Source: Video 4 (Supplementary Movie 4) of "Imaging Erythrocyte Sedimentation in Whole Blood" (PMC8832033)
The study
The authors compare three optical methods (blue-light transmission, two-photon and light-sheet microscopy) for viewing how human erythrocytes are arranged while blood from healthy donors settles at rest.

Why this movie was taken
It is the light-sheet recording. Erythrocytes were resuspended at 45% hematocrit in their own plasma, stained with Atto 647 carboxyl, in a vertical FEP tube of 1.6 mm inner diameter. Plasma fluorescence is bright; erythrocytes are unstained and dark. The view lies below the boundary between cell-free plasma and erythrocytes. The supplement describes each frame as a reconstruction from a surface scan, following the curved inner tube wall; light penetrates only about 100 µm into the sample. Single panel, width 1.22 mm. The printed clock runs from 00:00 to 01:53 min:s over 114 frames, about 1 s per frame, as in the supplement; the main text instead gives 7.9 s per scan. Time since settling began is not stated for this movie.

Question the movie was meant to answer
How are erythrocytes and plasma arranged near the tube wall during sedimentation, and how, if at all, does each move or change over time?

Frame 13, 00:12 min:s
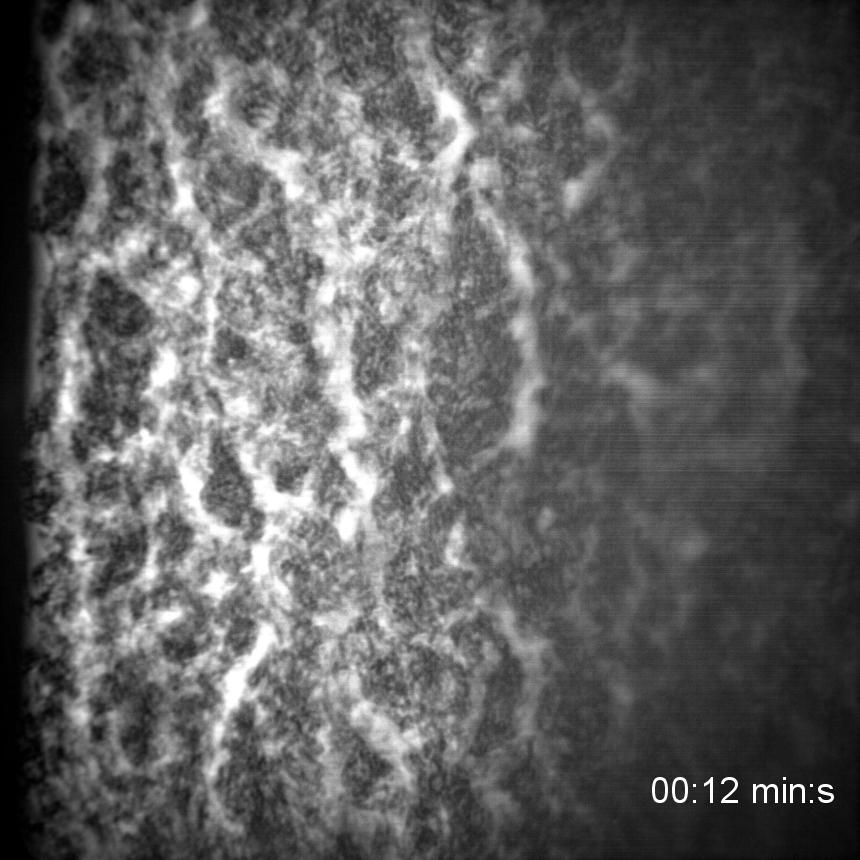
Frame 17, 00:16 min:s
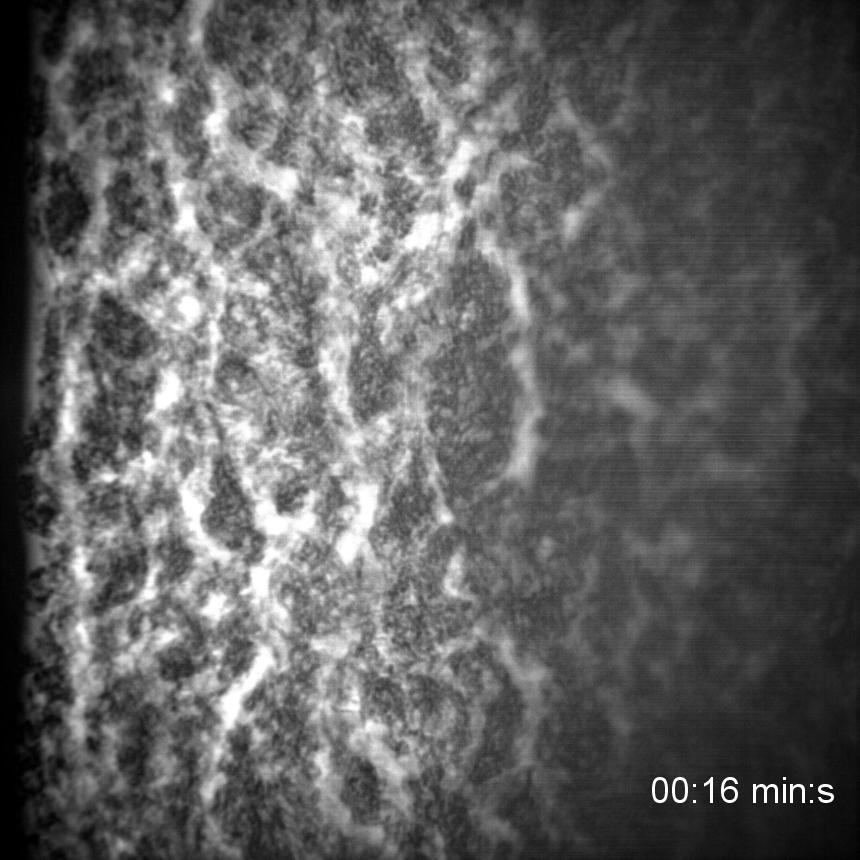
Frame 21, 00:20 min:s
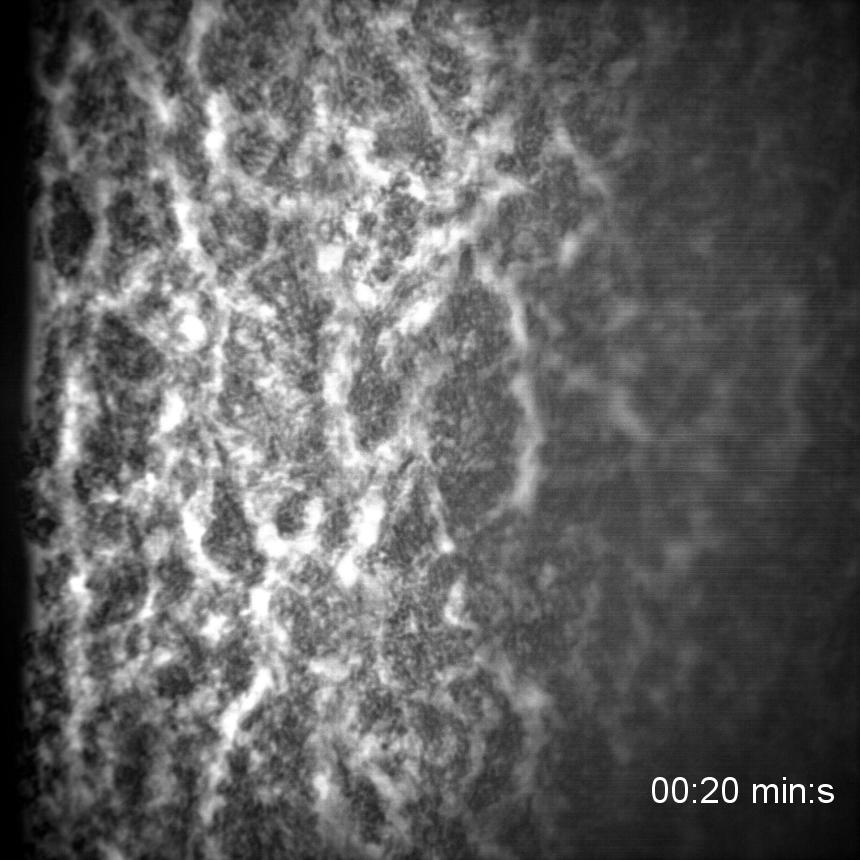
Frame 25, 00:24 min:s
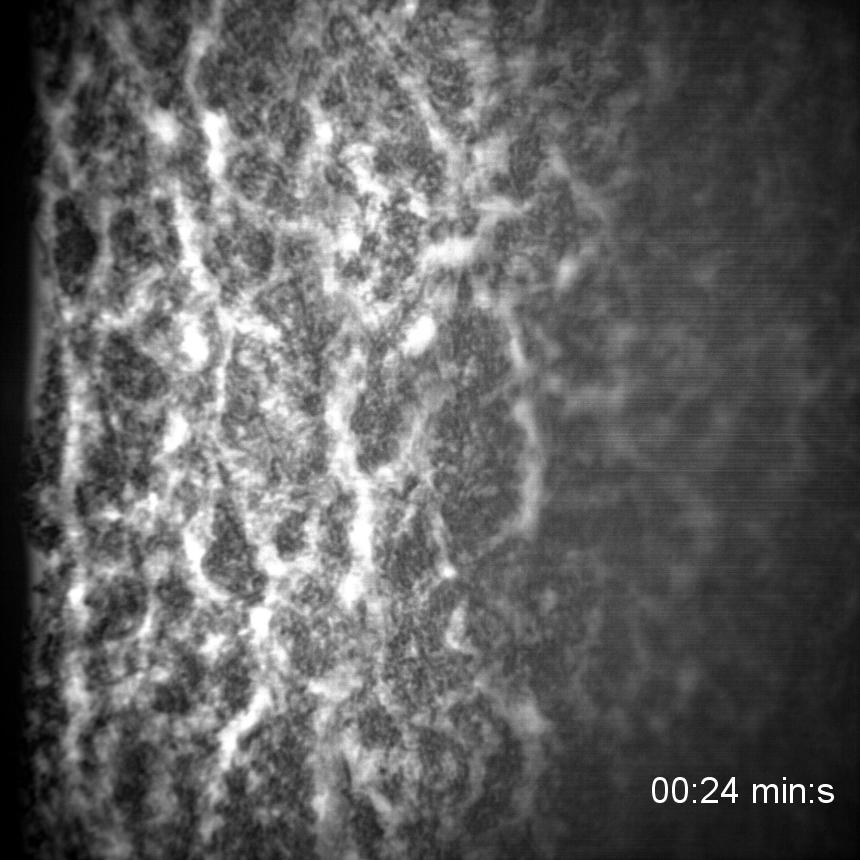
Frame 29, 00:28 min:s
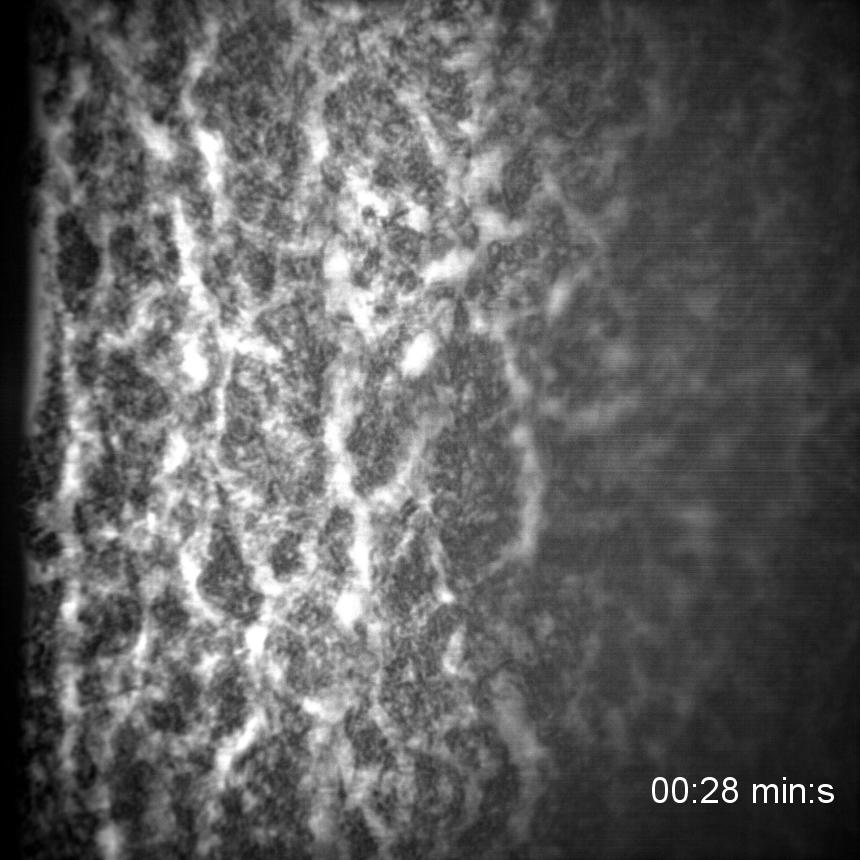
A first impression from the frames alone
Part of a settling network is stretched vertically instead of compressed. Seen: the aggregate above sinks about 20-25 µm per four-second interval while the oval sinks about 40-45 µm, and their separation grows by about 100 µm overall. The upper aggregate is slower even than aggregates near the slow lateral edge at that time, so the side-to-side shear does not readily explain it. Plasma enters and small dark clusters appear in the widening zone. Established: overall, a settling bed compacts under its own weight. Inference: the upper cells may be held by wall contact or by neighbours while the oval pulls away, so the network carries tension and cracks. Most channel switching falls in the same period.

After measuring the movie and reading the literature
Settling blood stretches briefly at one spot
At one spot in one movie of settling blood, clumps above lag behind the clump below and their distance grows by about half, but the zone also narrows sideways and gains no lasting plasma, so this looks like short-lived shear beside a slow patch; whether the cell network is under tension was not tested.

What could not be tested comes first: this movie contains no measure of stress, depth, wall contact or plasma speed, and no sample with weakened aggregation. The two indirect tests of cracking, lasting plasma gain in the zone and a field-wide link between stretching and brightening, both came out against it.

When blood stands still, red cells stick into a porous network that sinks while plasma escapes through cracks. The first reader saw one part lengthen instead of compact. That is there: in one zone of one light-sheet movie, 3 of 3 tracked pairs between the upper clumps and the oval moved 102-113 µm further apart between frames 13 and 48, while the oval stayed rigid to within 2%. Cell texture persisted to frame 25; identity is less certain by frame 42. The four largest vertical strains among 218 overlapping pairs lie in this zone. It began before frame 13, faded by about frame 33, and then reversed.

The claim that the upper clumps were slower than the tube edge holds in 4 of 8 four-frame steps, and not in frames 13-17. Averaged over frames 13-29 they form a slow island with faster material on both sides, so a simple wall-to-centre profile is not enough.

The mechanical reading is weaker. As the zone lengthened, its upper clumps drew together from 121 to 92 µm. Area rose 9% against -5 to +8% in four controls, and plasma fraction rose from 0.23 to 0.31 and returned to 0.23 by frame 29. The speed step is at least as steep sideways as vertically. An oblique shear band beside a slow patch would do this. Against my reading, early fits allow some opening (area factor 1.16 and 1.09, with large residuals), and each frame averages a 74-slice stack, so depth effects remain. Nor was overall compaction clear in this window: the median strain was -0.016 or +0.008 by method, so 'stretched while the rest compacts' goes beyond the data.

The two-photon movie shows a weaker patch in 1 of 3 checked windows, with some poor tracks, and almost none late. The transmission movie cannot show cells.

The source paper describes a compacting gel with cracks and places sudden velocity changes only in plasma channels; its Figure 3 is a still. Blood settling as gel collapse and uneven compaction with internal stress in synthetic gels are known. What remains is one measured, unreported local stretch. Depth-resolved, faster stacks would test whether it is tension.

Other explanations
1) Tension with cracking, upper cells held by wall or neighbours (first reader), about 15%. For: real lengthening by about 50%, early area factor 1.16, dark clusters at intermediate speed (4 px/frame against 7 in the oval), brief plasma rise. Against: lateral narrowing, no lasting plasma gain, no recoil or stress measurement. 2) Depth mixing, about 15%: each frame averages a 74-slice stack in 5 µm steps and sectioning is 'hard to specify', so slow near-wall and fast deeper material could be combined. Against: coherent texture and a continuous gradient. Cannot be excluded, and may contribute to the main reading. 3) Upward plasma drag on the upper patch, about 8%: the paper describes upflow; only 0.3% of small windows in the zone move up, but plasma itself is not tracked. 4) Tracking noise, drift or lighting, under 2%: the oval stays rigid to 1-2%. 5) Replacement by other cells: unlikely to frame 25-29, not excluded by frame 48.

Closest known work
Nearest is the source, PMC8832033 (opened): same movie; cracks, channels, compaction; no local extension. PMC8067274 (opened at passages): blood settling as delayed gel collapse with cracks; bulk speed only. PMC10355138 (opened at passages): heterogeneous displacement and localized internal stress in compacting synthetic gels; different material and geometry, no settling blood. What is left as new: a measured local vertical stretch in one zone of settling blood. Pribush 2010 (two papers) and Darras 2022 are cited by these but could not be opened, so the search is incomplete where precedent is most likely.

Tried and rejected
First correlation map: false near-zero speeds on the oval, attributed to a fixed stripe pattern; later tracking divided by the temporal mean. Whole-field strain against brightness change: Spearman 0.045, p=0.22, n=749, with a block at upper centre missing. Overall compaction in this window was not clearly measured: median vertical strain -0.016 (grid) and +0.008 (pairs); later windows are -0.003 to -0.012. Upward clusters in the zone: 0.3%. First Video_3 maps gave implausible values in fast early frames (39% of pairs above 0.15 at frame 37) and were replaced by forward-backward checked tracks. 'Channel switching in the same period' was not measured. A check's first script gave no output.

